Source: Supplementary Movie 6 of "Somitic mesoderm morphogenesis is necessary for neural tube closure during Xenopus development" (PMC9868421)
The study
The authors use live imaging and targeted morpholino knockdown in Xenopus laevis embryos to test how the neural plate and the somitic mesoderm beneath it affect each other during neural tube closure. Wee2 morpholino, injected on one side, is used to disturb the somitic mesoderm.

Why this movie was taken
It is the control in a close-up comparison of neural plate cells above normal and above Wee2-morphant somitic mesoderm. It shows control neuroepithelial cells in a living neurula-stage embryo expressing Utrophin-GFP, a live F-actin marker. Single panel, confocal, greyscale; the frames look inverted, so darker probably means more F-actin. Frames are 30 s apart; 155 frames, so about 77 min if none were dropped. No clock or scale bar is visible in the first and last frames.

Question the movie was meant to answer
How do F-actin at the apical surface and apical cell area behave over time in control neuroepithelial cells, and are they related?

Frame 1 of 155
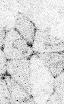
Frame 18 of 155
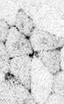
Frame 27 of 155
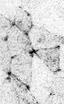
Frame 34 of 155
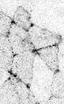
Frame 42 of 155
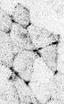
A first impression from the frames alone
The shared border elongates several-fold before the central cell's main narrowing, as if extension and apical narrowing were two phases. Seen: the uppermost cell's lower clump starts close to the hub (frame 1). The two separate steadily through frames 18, 27, 40 and 54, about three- to fourfold by eye, and then stay at a similar separation through frames 67-98. The central cell's strongest narrowing falls mostly after frame 54, when this border has almost stopped lengthening. Established: the Xenopus neural plate undergoes both convergent extension and apical constriction. Inference: this patch may extend along one axis first and then lose apical width, rather than shrinking evenly. The notes mention the border lengthening but not this order.

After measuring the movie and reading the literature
A neural cell border lengthens mainly by contact handover
In one patch of frog neural plate, the contact between two cells triples in length before one of them narrows fastest, but about 70% of the gain matches contact lost by a third cell, so it is mostly a change of neighbours rather than tissue stretching.

What remains untested comes first. This is one border in one control patch, the embryo axes are unmarked, and force was not measured. One proposed cause was tested and came out against: constriction of the top cell alone does not explain the border's growth.

The first reader saw the border between the central cell and the cell above the wedge grow several-fold, then stop, before the central cell's strongest narrowing. That is in the pixels. The length rises from 10.6 px at frame 3 to 31.1 at frame 54, then stays near 31–35; a tracker seeded only in frame 3 agrees. Half of the growth is done by about frame 32, half of the width loss by about frame 59, with ranges that do not overlap.

The proposed meaning, axial extension followed by narrowing, is only partly supported. The growing border is one part of a longer line of contact. The adjoining border, between the top cell and the cell above the wedge, shrinks to almost nothing, matching 0.7 of the gain (0.4–0.9). The whole line lengthens by 28% and the central cell's far side by 13%. Most of the growth is therefore contact changing hands. The late plateau also hides a small gap that opens between two corners; without it the border shortens to 25–26 px.

Nor is the early period free of constriction. By frame 54 the top cell has lost about half its area and the wedge about two thirds. The central cell shows an early decline, a stall and a fast late phase, though the early area loss is barely outside error. The late phase coincides with rising interior actin.

Some measurements favour the first reader. Between frames 25 and 42 the border gains 6.9 px while the top and central cells keep their areas, so remodelling and constriction can be apart in time. Even shrinkage of the top cell would leave its lost border at 10.9 px, not about 1. Neighbour exchange fits better than a corner dragged by constriction, and the hub also changes partners.

Over morphant mesoderm, one contact grows to about 13 px while one cell loses only 13% of its area, consistent with the paper's statement that exchange is unaffected there.

The paper plots area and actin, not border length. Its group already reported extension before constriction, with exchanges ceasing at constriction onset. What is left is a single possible overlap of the two, of modest interest.

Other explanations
1. Two-phase behaviour as first proposed, axial extension then apical narrowing (about 15%; it overlaps the lead reading). For: separated half-times; in f25–42 the border grows while A and L hold their areas; L lengthens 13%, the chord 28%; the same group reports extension before constriction. Against: W falls 19% (f8–25) and 16% (f25–42) during the 'extension', R also shrinks; about 70% of the growth is transfer; the axes are unmarked, so 'extension' along the body axis is not shown.

2. Constriction of A drags its corner away (about 5% as main cause). For: A halves in area by f54. Against: even shrinkage predicts 10.9 px for A–R, and growth continues while A's area is flat.

3. Passive stretching of L and R by shrinking neighbours (a contributor; under 5% as main cause). For: 13–28% lengthening, and the model in PMC10733383. Against: far short of threefold.

4. Tilt, curvature or hub misidentification (about 2%). For: the hub splits after about f54 and late bending is likely. Against: most growth is earlier, and a frame-3-seeded tracker reproduces it.

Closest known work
Nearest: PMC9340557 (opened; same group). Closure is two-stage, convergent extension first; posterior neighbour exchanges cease when apical constriction starts; area, exchange counts and cell-group dimensions are plotted. Same: the order at tissue scale. Left as new: in one patch, contacts still change hands while some of the cells are already shrinking.

PMC10733383 (opened): scattered constricting cells make neighbours elongate anteroposteriorly. Same: uneven constriction, modest neighbour elongation. Differs: no border handover in the passages read.

PMC6115189 (opened): shrinking and elongating junctions during Xenopus neural plate intercalation. Same: junction remodelling. Differs: concerns polarity proteins, not order against narrowing.

PMC9868421 (source, opened): area against actin only.

PMC6037471 (search abstract only): vertices slide along cell peripheries in Drosophila germband. Same: a corner moves and transfers contact. Differs: tissue, no constriction.

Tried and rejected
Constriction of A as the sole driver of the handover: came out against. Window-by-window handover is weak: 0.6 (0.1–1.5) in f3–25, 0.9 (0.2–2.7) in f25–42, 0.4 (−1.8 to 3.6) in f42–54; only the whole f3–54 span is tight. The early area loss of A (−22%, range −41 to +1) is not secure by itself. Template matching to Movies 3, 4 and 7 to find the axes: 0.35–0.62, inconsistent, no positive control, uninformative. A fixed-height kymograph crosses A early, so it was not used for width.

